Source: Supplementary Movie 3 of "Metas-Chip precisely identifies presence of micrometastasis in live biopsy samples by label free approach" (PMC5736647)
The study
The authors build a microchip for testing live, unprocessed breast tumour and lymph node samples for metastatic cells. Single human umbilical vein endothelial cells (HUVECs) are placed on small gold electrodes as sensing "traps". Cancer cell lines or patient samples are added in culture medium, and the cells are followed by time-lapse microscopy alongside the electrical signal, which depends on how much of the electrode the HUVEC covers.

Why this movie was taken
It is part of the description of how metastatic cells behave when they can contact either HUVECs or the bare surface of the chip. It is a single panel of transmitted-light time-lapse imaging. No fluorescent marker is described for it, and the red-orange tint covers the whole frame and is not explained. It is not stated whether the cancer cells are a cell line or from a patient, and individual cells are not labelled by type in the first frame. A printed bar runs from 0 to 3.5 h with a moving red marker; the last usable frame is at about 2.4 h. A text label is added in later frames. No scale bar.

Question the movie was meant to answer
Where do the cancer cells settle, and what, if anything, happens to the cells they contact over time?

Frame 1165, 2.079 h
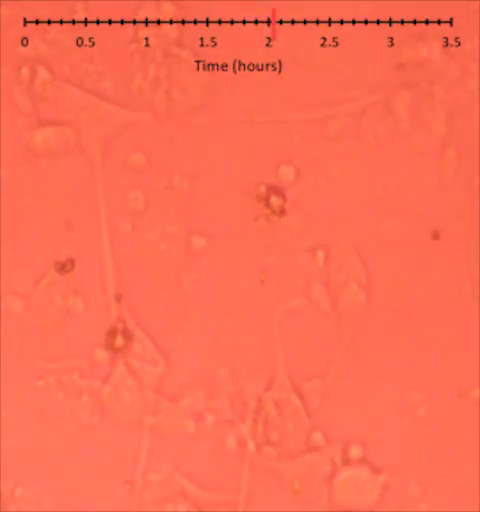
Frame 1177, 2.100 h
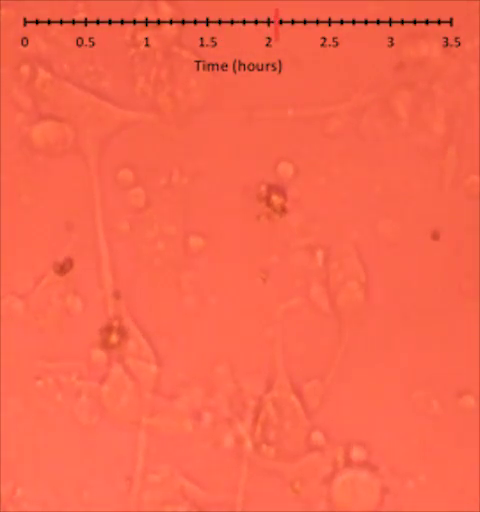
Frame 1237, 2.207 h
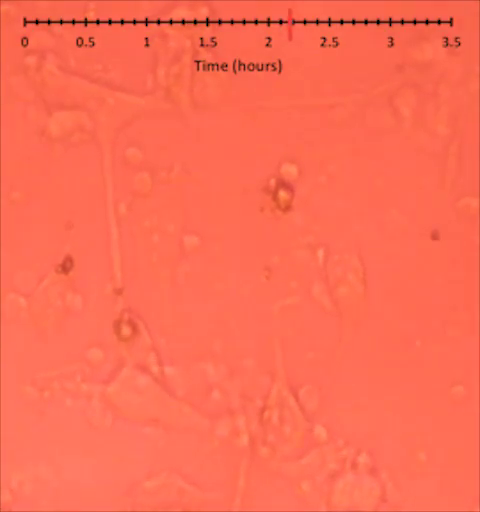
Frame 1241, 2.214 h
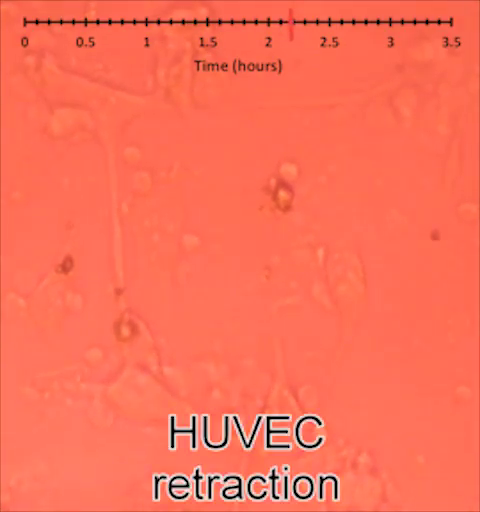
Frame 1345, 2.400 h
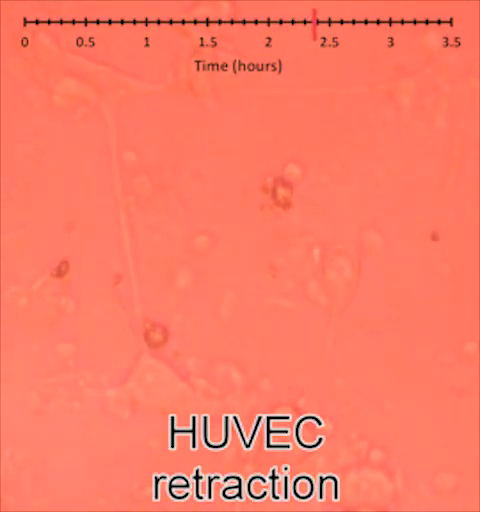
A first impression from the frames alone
The HUVEC process lengthens while the metastatic cell moves away, so this process is not what pulls the cell. Frames: the metastatic cell moves sideways by a little over one diameter while the branched cell's process swings into a longer, slanted line. The apex of the HUVEC below follows, and at 2.330-2.400 h the metastatic cell lies slightly ahead of it. The curved strand on the leading side has already gone, and no puller is visible there. Inference: a contracting process should shorten and draw the cell toward the branched HUVEC, so the process looks stretched. The drive may be the lower HUVEC, a thin lamella invisible in transmitted light, or the round cell's own motility. This revises my earlier reading of passive carriage by tension in the process.

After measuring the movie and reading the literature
Cancer cell strung between two tugging vessel cells
In one cell in one movie, a round cancer cell drifts sideways together with the lower vessel-lining cell while a thread from an upper one swings and later lengthens, and about 13 minutes after the thread reaches its full length the lower link disappears and the cell jumps back up roughly along the thread, which suggests the thread was taut and pulling.

A round cell labelled metastatic sits between a process descending from a branched HUVEC and the pointed top of a second HUVEC. The first reader saw it move sideways while the process grew longer, and concluded that this process does not pull it. Everything here is one cell and one event, without membrane labels, so what drives the motion is not tested directly.

The motion is real: 44.8 px to the right between frames 1177 and 1345 relative to an isolated speck, about one and a half diameters. The lengthening is half right. From 1177 to 1257 length is flat while the cell moves 20 px sideways and 10 px toward the branched cell. It then rises 29.6 px by 1345, with 17.9 px from the upper border retreating and 12.0 px from the cell moving away. Over the window the cell moves 44 px across the process and only 1.4 px along it. A shortening process would not be expected to drive such transverse motion. The lower HUVEC might: both its flanks move right too, by 18 and 50 px against the cell's 39, though which leads was not tested. The sheet on the leading side is still there early in the window.

The first reader asked for a laser cut. The movie holds a natural release, about 13 minutes after the process reached full length. Between stored frames 1437 and 1441, 26 s apart, the thread joining the lower HUVEC to the cell disappears and the cell jumps 54 px up and left; the next largest step in the track is 21 px. Background stays within 1 px, the lower HUVEC shifts about 4 px the other way, and the process then withdraws, leaving the cell behind. The simplest reading is a taut process balanced from below. Against it, the jump is up to 20 degrees off the process axis and the cell falls back 13 px in the next frame. That the tension existed throughout 1177-1345 is inferred.

Whether the cell carried the load or rode on a HUVEC-HUVEC bridge is open. Own motility is not excluded: afterwards it returns to the lower HUVEC without a visible thread, partly in jerks.

The event was seen in 0 of 5 other movies, sampled; a cluster moves with a retracting HUVEC in 1 of 5, while in Movie 7 the cell hardly followed at first. The paper cites Movie 3 only for selective attachment. Fig. 2 and the supplement passages found do not show this event; Figs 1 and 3-6 were not opened. Tension and recoil of cell processes are familiar, so this is one unlabelled example of a known kind.

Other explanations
1. Round cell's own motility drives the displacement in 1177-1345, 15%. For: after release it goes from (131,279) at 1473 to (211,361) at 1641, back to the lower HUVEC, with no visible thread. Against: in the window it moves with the HUVEC's flanks; the return includes jerky 18-21 px steps, which also fit an invisible tether.
2. The upward jump is new, active withdrawal by the upper HUVEC rather than tension already present, 12%. For: the process goes on withdrawing for minutes. Against: 54 px within one 26-s interval, coinciding with loss of the lower thread.
3. Drift, splice or medium flow, 3%. Against: background registration under 1 px across the jump, speck and debris still, time marker continuous.
4. Something else or a mixture, 5%.

Versions inside the best explanation, not separable here: (a) a continuous HUVEC-HUVEC bridge with the round cell stuck to its side, about half of the 65%: at 1357-1437 the strand seems to run past the cell's left edge to the apex; (b) the round cell itself is the load-bearing link; (c) the collapsing right-hand sheet contributes in 1177-1257, but it is gone by 1297 while motion continues.

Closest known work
The only paper opened is the source, PMC5736647 (read in parts): HUVEC retraction after cancer-cell contact, with force attributed to the cancer cell. Left as new beside it: the measured displacement and length of one process, and the one release with recoil.

Not opened, known only from search results, so leads and not tests: PMC8200952 and PMC3668949, thin links between cancer and endothelial cells, about communication and transfer; PMC10238207, endothelial mechanics in cancer-cell transmigration; PMC10366990, recoil after laser cutting used to show tension; PMC8190030, rupture forces of cadherin bonds between cells. That cell processes bear tension and recoil on release is established knowledge, and is the reason for calling this a known kind.

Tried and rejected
Automatic fork detection for process length gave inconsistent points and was discarded. Lower-HUVEC apex tracking by brightness peak jumped between features; flank positions used instead. Drift, splice and flow rejected as causes of the motion or the jump. Steady lengthening over the whole window rejected: flat in 1177-1257. A bright bead near the process may shift up with the recoil, but its identity is uncertain and it is not used. A frame-difference search for the Movie 7 retraction found only opening frames, so it is not evidence either way; the retraction was seen by eye. Frames after 2.4 h were readable to 3.5 h. Correction to my first draft: the delay between full length and release is about 13 min, not half an hour.

